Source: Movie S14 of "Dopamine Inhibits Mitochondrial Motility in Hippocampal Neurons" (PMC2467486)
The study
The authors culture hippocampal neurons from embryonic day 18 rats, label their mitochondria with fluorescent proteins delivered by lentivirus, film axon segments, and test how drugs acting on dopamine receptors and serotonin affect mitochondrial movement.

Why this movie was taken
It is one part of a four-hour recording of an axon segment under successive drug conditions. This part follows addition of bromocriptine, a dopamine D2 receptor agonist (5 µM elsewhere in the paper; dose not restated here). An untreated hour was filmed before it; bromocriptine was later washed out and a D1 receptor agonist, SKF38393, added. Red is a mitochondria-targeted red fluorescent protein. Single panel, widefield fluorescence, 63× objective, one frame every 10 s for about 1 h; the printed clock restarts at 00:00:00. Scale bar 10 µm. The paper does not explain the two blue lines; they probably mark out the imaged axon segment. The supplement lists Movies S14 and S15 out of order; identification follows the file's caption.

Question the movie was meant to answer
How do mitochondria in the axon behave during the hour after bromocriptine is added?

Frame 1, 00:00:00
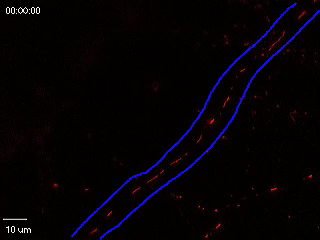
The axon supplies its distant parts with ATP and calcium buffering by distributing mitochondria along its length. In axons generally, kinesin-1, coupled through Miro and Milton/TRAK adaptors, carries them along microtubules toward the tip, and dynein carries them back toward the cell body. Many stay parked for long periods, held by anchors such as syntaphilin or by release of the motors, often where demand is high. Receptor signalling can shift this balance: D2 receptors typically couple to Gi/o, lowering cAMP and altering kinases such as Akt and GSK3β. The experiment asks whether bromocriptine, acting on D2 receptors, changes how many mitochondria travel and how far.

At the start of this recording, the mitochondria-targeted fluorescent protein shows a dozen or so separate mitochondria strung in single file along roughly 140 µm of axon, with long stretches between some of them. Most are rods a few micrometres long lying parallel to the axon, as expected in a narrow process packed with aligned microtubules; one thread nearer the upper end reaches about 10 µm, though it could be several end to end, and a few are mere dots. Mitochondria outside the outlined segment probably belong to neighbouring neurites. One frame cannot show which are moving, nor which end faces the cell body.

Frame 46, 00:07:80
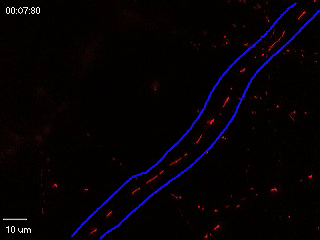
The axon is carrying mitochondria past others that stay docked. The larger rods, the long thread and the brighter dots keep their places and order over seven and a half minutes, as expected if anchors such as syntaphilin hold them or their motors are disengaged. From about 05:20, however, a small, faint mitochondrion can be picked up in the gaps between them, near the lower end and then successively farther up. It has covered roughly 50 µm by the end of the interval, about 0.4 µm/s, a normal speed for kinesin or dynein. It is lost wherever it passes a brighter organelle, so that it is one traveller is likely, not certain.

A second movement is short. A dot lying about 3 µm below the short rod under the long thread creeps toward it and by about 06:00 has joined it or come to lie alongside; overlap alone does not show fusion. Bromocriptine has therefore not abolished transport here, and since many axonal mitochondria are docked anyway, the parked majority is no measure of its effect.

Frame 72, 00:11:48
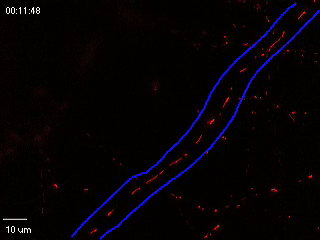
The axon's faint traveller keeps going while the docked mitochondria stay put. As a small dot it moves from about the middle of the segment, past the bright short mitochondrion and the short rod, to the lower end of the long thread. It runs at about 0.27 µm/s until 10:00, then creeps only about 5 µm in the remaining two minutes. Steady progress in one direction points to kinesin or dynein on microtubules. The slowing begins where several stationary mitochondria crowd together, so an obstacle on the track, a change in motor engagement or a brief capture by an anchor could each explain it.

The second rod from the lower end also shifts up the axon, by about 1 µm at its ends. That is far short of a run and fits slack on a tether or a brief motor pull. The rods keep their length and do not fragment, so depolarisation or calcium injury is an unlikely reason for the docking, although this label does not measure membrane potential.

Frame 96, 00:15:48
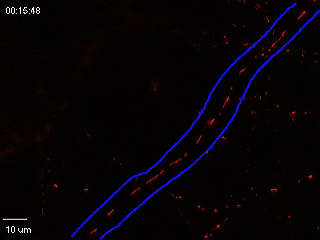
The axon's traveller passes the long thread and leaves the segment. It creeps along the thread for about two minutes, reappears beyond the upper tip at about 14:10, and reaches the upper end of the segment by 15:30 at roughly 0.2 µm/s. Taken with its earlier positions, one mitochondrion has probably crossed almost the whole 140 µm in about ten minutes, so tracks and ATP supply still support long-range transport under bromocriptine. The dozen larger mitochondria do not join in. In cultured cortical axons generally, only about a quarter of mitochondria are motile (PMC4930613), so a few travellers passing docked ones is not in itself abnormal.

In a neighbouring neurite, outside the lower half of the segment, a slender piece draws out of a bright mitochondrion over about three minutes. By the end it is separate and some 3-4 µm away. A motor may be pulling a daughter free by fission, or an organelle that lay alongside may be setting off; the label cannot tell these apart.

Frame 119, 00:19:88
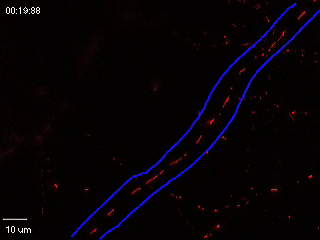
Transport continues both beside and inside the segment. In the neighbouring neurite, the slender piece that left its bright partner runs about 11 µm, roughly half of it in the first 40 s (at least 0.15 µm/s), then creeps and stops near stationary mitochondria. The slowing could reflect motors disengaging, opposing motors engaging, or capture by an anchor.

Inside the segment, a second faint mitochondrion enters at the lower end at about 17:00 and moves up at about 0.26 µm/s, past the first three rods. It halts some two and a half minutes later at the upper tip of the longest rod in the lower half. It takes the same direction as the earlier traveller, so the same motor type probably drives both, but without knowing where the cell body lies this could be kinesin or dynein. The larger mitochondria stay docked beside a working track, which favours local anchoring or disengaged motors over general failure of ATP supply.

The long thread now has a clear gap in its middle. This could be fission or two abutting mitochondria drawing apart; slight defocus is possible.

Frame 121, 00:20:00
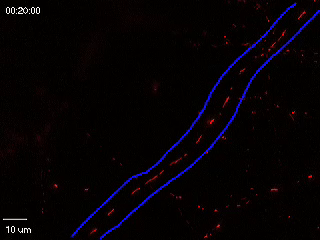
The axon keeps its larger mitochondria docked, and no mitochondrion in the segment or in the neighbouring neurites makes a clear directed run. The faint one that had just come up from the lower end stays at the upper tip of the longest rod in the lower half, so it has paused or docked there, although the glow of its neighbour makes it hard to separate. Only about 20 s pass, so this adds little: a mitochondrion at typical motor speed would have shifted by a few micrometres, but one resting between runs would look the same.

The gap in the middle of the long thread is unchanged, so it is not a one-frame flicker. That does not distinguish mitochondria lying end to end from fission or from a thin stretch of one organelle. Some small mitochondria change brightness without moving, which is no transport response.

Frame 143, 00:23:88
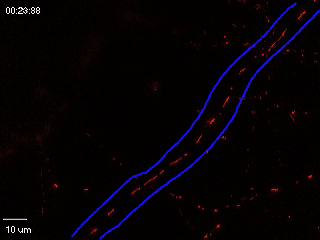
The axon is now quiet for about three and a half minutes: the rods, dots and interrupted long thread hold their places, and no traveller can be picked up in the gaps or in the neighbouring neurites. This follows twenty minutes in which two faint mitochondria ran through part or all of the segment. A lull this long could simply be the spacing between occasional travellers, so it is not evidence that bromocriptine is progressively shutting transport down.

The one small change in the segment is in the lower half, where the longest rod reaches about 1 µm farther toward the lower end while its upper tip stays in place. A motor pulling on one end of an anchored organelle could stretch it this way, but a tilt bringing its tip into focus would look the same, and it has not joined the next mitochondrion.

The gap in the long thread stays open throughout. That makes a momentary focus effect unlikely and fits a real break or thin neck.

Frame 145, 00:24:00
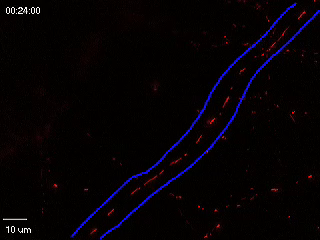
The long thread is sending a thin tip up the axon. Within about 20 s its upper end reaches about 1 µm farther, as a slender, dim extension, while the bright part just below and the lower end stay put. A motor pulling on one end of an otherwise anchored mitochondrion would draw out such a tubule; a thin part tilting into focus is the main alternative. The gap in the middle of the thread stays open, so its two parts have not rejoined.

The other mitochondria in the segment remain docked and none makes a directed step, though over so short a time one pausing between runs would look the same. In a neighbouring neurite, a faint dot appears beside a stationary mitochondrion; with no path linking it to an earlier position, it could be an arrival or a small mitochondrion coming into focus.

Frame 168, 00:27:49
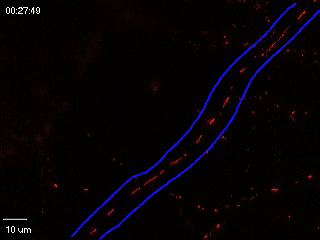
The long thread keeps its new, slender upper tip, which lengthens by about another micrometre in the first minute and then holds for roughly three minutes. Its bright part and lower end do not travel, so this is stretching or a thin extension from a docked organelle, probably under motor pull, not transport of the whole mitochondrion. Because it lasts, a brief focus change is a weaker explanation.

The rest of the axon is quiet. The rods and small dots stay in order, and no traveller is seen crossing the gaps or running in the neighbouring neurites. Nearly eight minutes have now passed without a run in the segment, after two in the first twenty. Two events are too few to call this a decline, and Gi/o-coupled receptors generally signal within seconds to minutes, so a bromocriptine effect could already have been in place when filming began. Whether it was depends on how busy this axon was before the drug.

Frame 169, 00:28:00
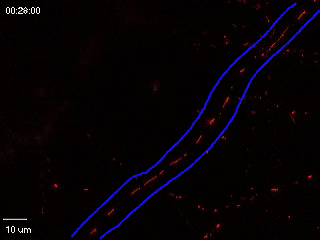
The axon keeps its mitochondria docked, with every rod and dot in the segment holding its place. Only about ten seconds pass, in which a motor-driven mitochondrion would move a few micrometres at most, so this barely strengthens the case for anchoring and would miss one pausing between runs.

The long thread's slender tip ends about half a micrometre short of its last position, but still more than a micrometre beyond where it lay before it began to extend. The extension has therefore largely lasted. Its faint end may have slipped out of focus, or the organelle may have recoiled slightly on its tether. A faint speck just beyond the tip could be its dim end or a tiny separate piece, and one frame cannot decide. Mitochondria in the neighbouring neurites make no clear directed run, so the lull in transport continues.

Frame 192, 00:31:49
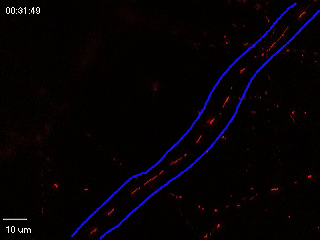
The uppermost rod in the segment is being drawn out. From about 29:50 its upper tip lengthens by about half a micrometre, and over the last 40 s a slender process extends several micrometres farther up the axon while the rod's body stays in place. Successive positions of the tip can be followed, so this is movement and not a single flicker. A motor pulling a thin tubule from an anchored mitochondrion would look like this, as would a slender mitochondrion that lay along the rod and is now sliding away from it.

Elsewhere the rods, dots and long thread stay docked, no traveller is seen in the gaps, and the neighbouring neurites show no clear run. The short rod below the long thread looks slightly hooked but does not travel, so it may be flexing on its attachment. After more than ten minutes without a run, this is the first sign of motor force on a docked mitochondrion at this end of the axon.

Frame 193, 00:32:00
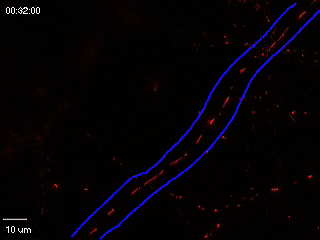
The slender process drawn out of the uppermost rod is now separate. A clear gap lies between the rod, which stays put, and a thin piece several micrometres up the axon. Coming after a progressive extension, this looks like a thin mitochondrion pulling free, and it probably moves by motors because it has advanced while the rod has not. It could be a daughter pinched off by fission or an organelle that had lain alongside the rod; the uniform label does not show whether the two ever shared a matrix.

The other mitochondria in the segment keep their places, which over about ten seconds says little about anchoring. The short rod below the long thread keeps its slightly hooked shape without travelling, so the bend is not a one-frame flicker, although it could still be two overlapping mitochondria.

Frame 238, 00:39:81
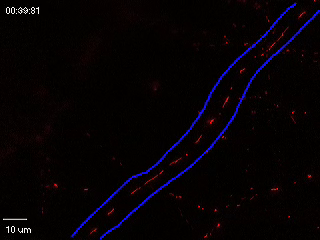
A neighbouring neurite carries a mitochondrion on a long run that crosses the outlined axon. Entering view at about 33:10 from the side where small mitochondria are plentiful, it travels over 110 µm in a little over six minutes, averaging about 0.3 µm/s, with a pause of about a minute early on. It passes over or under the axon at about 37:40-38:20 without turning into it, and reaches the bright, stationary mitochondrion on the far side. Such persistence in one direction shows kinesin or dynein working well on intact tracks more than half an hour into bromocriptine.

In the outlined axon, the thin piece freed at the upper end moves out of the segment within the first 40 s, and no other run follows there. In the lower half, the dot at the upper tip of a rod jumps about 1 µm up the axon at about 33:20 and stays separate: a short motor pull or the completion of a division. The longest rod and its lower neighbour seem to approach, but the crossing mitochondrion passed over that spot, so it does not show contact or fusion.

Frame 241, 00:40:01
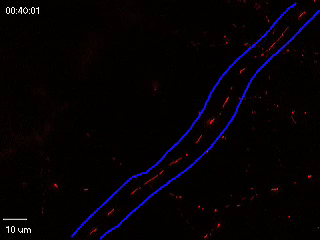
The neighbouring neurite's long-distance mitochondrion is still running at 40 minutes. Having passed the bright, stationary one, it heads on away from the outlined axon and covers about 10 µm in 30 s. At about 0.33 µm/s, its average over the whole crossing, this is steady motor-driven transport; neurite polarity is unknown, so kinesin and dynein cannot be told apart. The bright mitochondrion stays put, so docking and motor engagement differ between organelles in what is probably the same process.

In the outlined axon, the resident mitochondria remain docked and nothing travels. In its lower half, the longest rod and its lower neighbour are again clearly apart now that the crossing mitochondrion has gone, so they had not fused.

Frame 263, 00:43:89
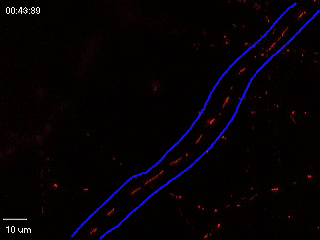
The axon keeps its mitochondria docked for roughly three and a half more minutes. Rods, dots and the long thread hold their places and no traveller is seen in the gaps. In the neighbouring neurite, the long-distance mitochondrion carries on out of view within the first half minute, and no further run follows. Transport nearby without transport here fits local anchoring or sparse traffic in this axon, without tying either to bromocriptine.

The long thread still has the gap in its middle, now open for over twenty minutes, and keeps its slender upper tip. A lasting break or thin neck is therefore likelier than a focus effect, although two mitochondria that were always separate remain possible. In the lower half, the longest rod and the short piece at its upper tip look more continuous, with their outer ends in place; contact or focus explains this as well as fusion. The hooked short rod looks straighter without travelling, consistent with flexing in place.

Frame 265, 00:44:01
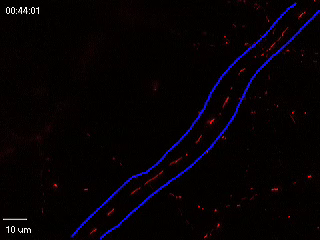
The axon keeps its mitochondria docked: the rods, the small dots and both ends of the long thread hold their places, and no mitochondrion makes a directed step in the segment or in the neighbouring neurites. Only about 20 s pass, in which an actively transported mitochondrion would shift by several micrometres. The absence of movement therefore argues against a run under way at this moment, but says almost nothing about how often travellers pass, and nothing on whether bromocriptine is the cause.

The long thread dims slightly along its length without its tips moving, and the short rod below it still has a faint piece at its lower tip. Differences this small over so short a time are within focus and signal flicker, so they indicate neither fission nor fusion.

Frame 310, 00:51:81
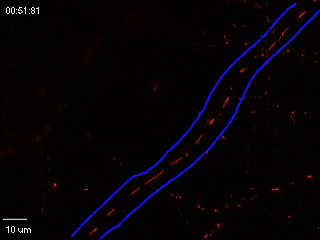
A mitochondrion enters the axon from its lower end and stops at the first docked one. At about 48:10 it approaches the lowest rod, and within a minute a thin tip pokes out beyond that rod's upper end; by about 50:30 the tip has drawn back. The rod then stays about 15% brighter, as expected if the newcomer has fused with it or parked along it. Its halt at an occupied site fits capture by an anchor or an obstruction, with fusion possible but unproved.

A similar meeting occurs at the short rod below the long thread. The faint piece at its lower tip moves up to the rod at about 50:00 and joins it within some 30 s, leaving a compact organelle. In the lower half, the gap between the longest rod and the short piece at its upper tip fills in and stays filled for about five minutes, which makes contact or fusion likelier than a focus effect.

The other mitochondria remain docked, and the long thread's gap persists. Transport in this axon has resumed late in bromocriptine exposure, though only with short runs.

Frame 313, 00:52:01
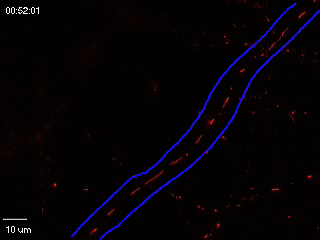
The axon keeps its mitochondria docked: every rod and dot in the segment holds its place, and none makes a directed step there or, clearly, in the neighbouring neurites. The interval is only about 30 s, in which a mitochondrion under steady motor transport would typically move several micrometres, so no obvious run is under way; one pausing between runs would look the same.

The earlier meetings hold. The lowest rod keeps its added brightness, and the short rod below the long thread stays compact, with no piece reappearing at its lower tip. Both fit newcomers that have fused with or settled beside a docked mitochondrion. The long thread's gap is unchanged. Nothing here links the stillness to bromocriptine.

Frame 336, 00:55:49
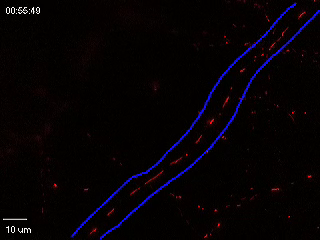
A small mitochondrion sets off down the axon from the cluster just below the long thread. It can be followed for about 80 s as a faint dot emerging from the cluster, passing a stationary dot, and settling about 2 µm below it, some 3-4 µm in all at roughly 0.05 µm/s. Its direction is opposite to the earlier travellers in this axon, so the opposite motor is probably engaged, or a tether is drawing it back. The slow, halting advance fits brief motor bouts against drag or intermittent capture better than a committed run.

The other mitochondria stay docked for nearly four more minutes, no traveller crosses the gaps, and neighbouring neurites show no clear directed run. The long thread keeps its mid-gap and its slender upper tip without its halves separating further. Bromocriptine exposure thus still leaves motors able to move small mitochondria here, while the larger ones hold their sites.

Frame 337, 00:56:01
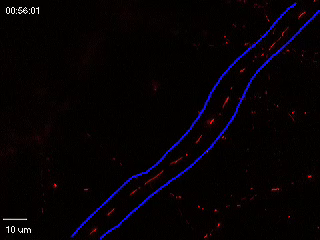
The small mitochondrion that left the cluster below the long thread edges on, about half a micrometre farther down the axon in ten seconds. The step alone is close to the limit of measurement, but it continues the same path in the same direction, so slow motor-driven creep is the simplest reading.

Every larger rod, dot and thread tip in the segment holds its place, and no mitochondrion in the neighbouring neurites makes a clear run, which over ten seconds adds little. The long thread keeps the gap in its middle. The small dots just below it dim slightly without moving, which does not indicate a mitochondrial response.

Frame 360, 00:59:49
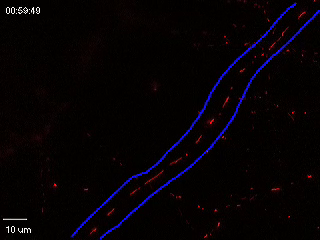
The axon ends the hour with its larger mitochondria docked and one small one newly settled. The dot moving down from the cluster below the long thread advances about 2 µm more, backs up by about 1 µm, then stays in the gap above the short rod for the last three minutes. A reversal followed by a stop fits opposing motors and then capture by an anchor. No other run is seen here or in the neighbouring neurites. The longest rod and its lower neighbour keep a clear gap; that neighbour's tips only brighten and dim.

Across the hour the axon was not still. One faint mitochondrion probably ran nearly its whole length, another about 36 µm, and a few made short moves that ended at docked mitochondria; a neighbouring neurite carried one for over 110 µm. Bromocriptine therefore leaves tracks, ATP and motors working, and a quiet axon here means sparse traffic past docked mitochondria. Whether the drug thinned that traffic depends on the untreated hour and the washout.

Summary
Axons supply distant regions with ATP and calcium buffering by distributing mitochondria: kinesin-1 and dynein move them along microtubules, while anchors such as syntaphilin, or disengaged motors, keep others parked. Here, mitochondria-targeted fluorescent protein shows about a dozen mitochondria along roughly 140 µm of axon that keep their sites for the whole hour.

Small, faint mitochondria move past or between them. One probably runs almost the whole segment from about 05:20 to 15:30, at 0.2-0.4 µm/s with a slow passage along the long thread. Another enters at 17:00 and stops after about 36 µm. Later movements are short: a thin piece leaves the uppermost rod at about 32:00, a newcomer stops at the lowest rod at about 48:10, and a dot creeps several micrometres the other way near the end.

Docked mitochondria also change. The long thread develops a lasting mid-gap by about 19:40 and a slender upper tip, about 2 µm long, from 24:00. A neighbouring neurite sends a mitochondrion over 110 µm, across the axon, between 33:10 and 40:20. Tracks, ATP supply and motors therefore still work.

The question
During the hour after bromocriptine, the larger mitochondria stayed docked and traffic past them was sparse: two runs over 30 µm in the outlined axon, both begun in the first 20 minutes, and a few short moves.

The companion recordings show the same axon. In the untreated recording (Movie S13) the same mitochondria sit at almost the same sites, so their docking preceded the drug. At least five runs over 30 µm pass them there, mostly toward the upper end as in this movie, and brighter. After washout and the D1 agonist (Movie S15), several long runs occur again. In this axon, then, bromocriptine is accompanied by fewer travellers, not by stopping of the docked ones, and traffic recovers afterwards.

This supports D2 signalling reducing transport but does not prove it. It is one axon, brightness scaling differs between recordings, and the faintest travellers are hard to see. The recovery follows both removal of bromocriptine and addition of a D1 agonist, so it cannot be assigned to either. A vehicle control and a D2 antagonist would be needed.

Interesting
First, travellers stop at docked mitochondria. The lowest rod stays about 15% brighter after a newcomer reaches it, and two small pieces separately join the short rod below the long thread. Fusion or parking alongside would both do this. I am fairly sure of the arrivals and unsure of fusion; photoactivated matrix GFP in the traveller would decide.

Second, thin pieces leave docked mitochondria. The uppermost rod extends a slender process that detaches at about 32:00, after which the rod is at least 10% dimmer, and a neighbouring neurite shows a similar departure at about 15:30. Motor pulling followed by fission is plausible, but an organelle lying alongside could also set off. Drp1 inhibition with matrix photoactivation would test this.

Third, the long thread's gap appears soon after the traveller passes it and stays open for 40 minutes, while its upper tip extends. In the lower half, by contrast, the longest rod and a short piece become joined in about the last 13 minutes. These may be division and fusion of docked mitochondria. I am fairly sure that both changes last, less sure of their cause; z-stacks would exclude focus.

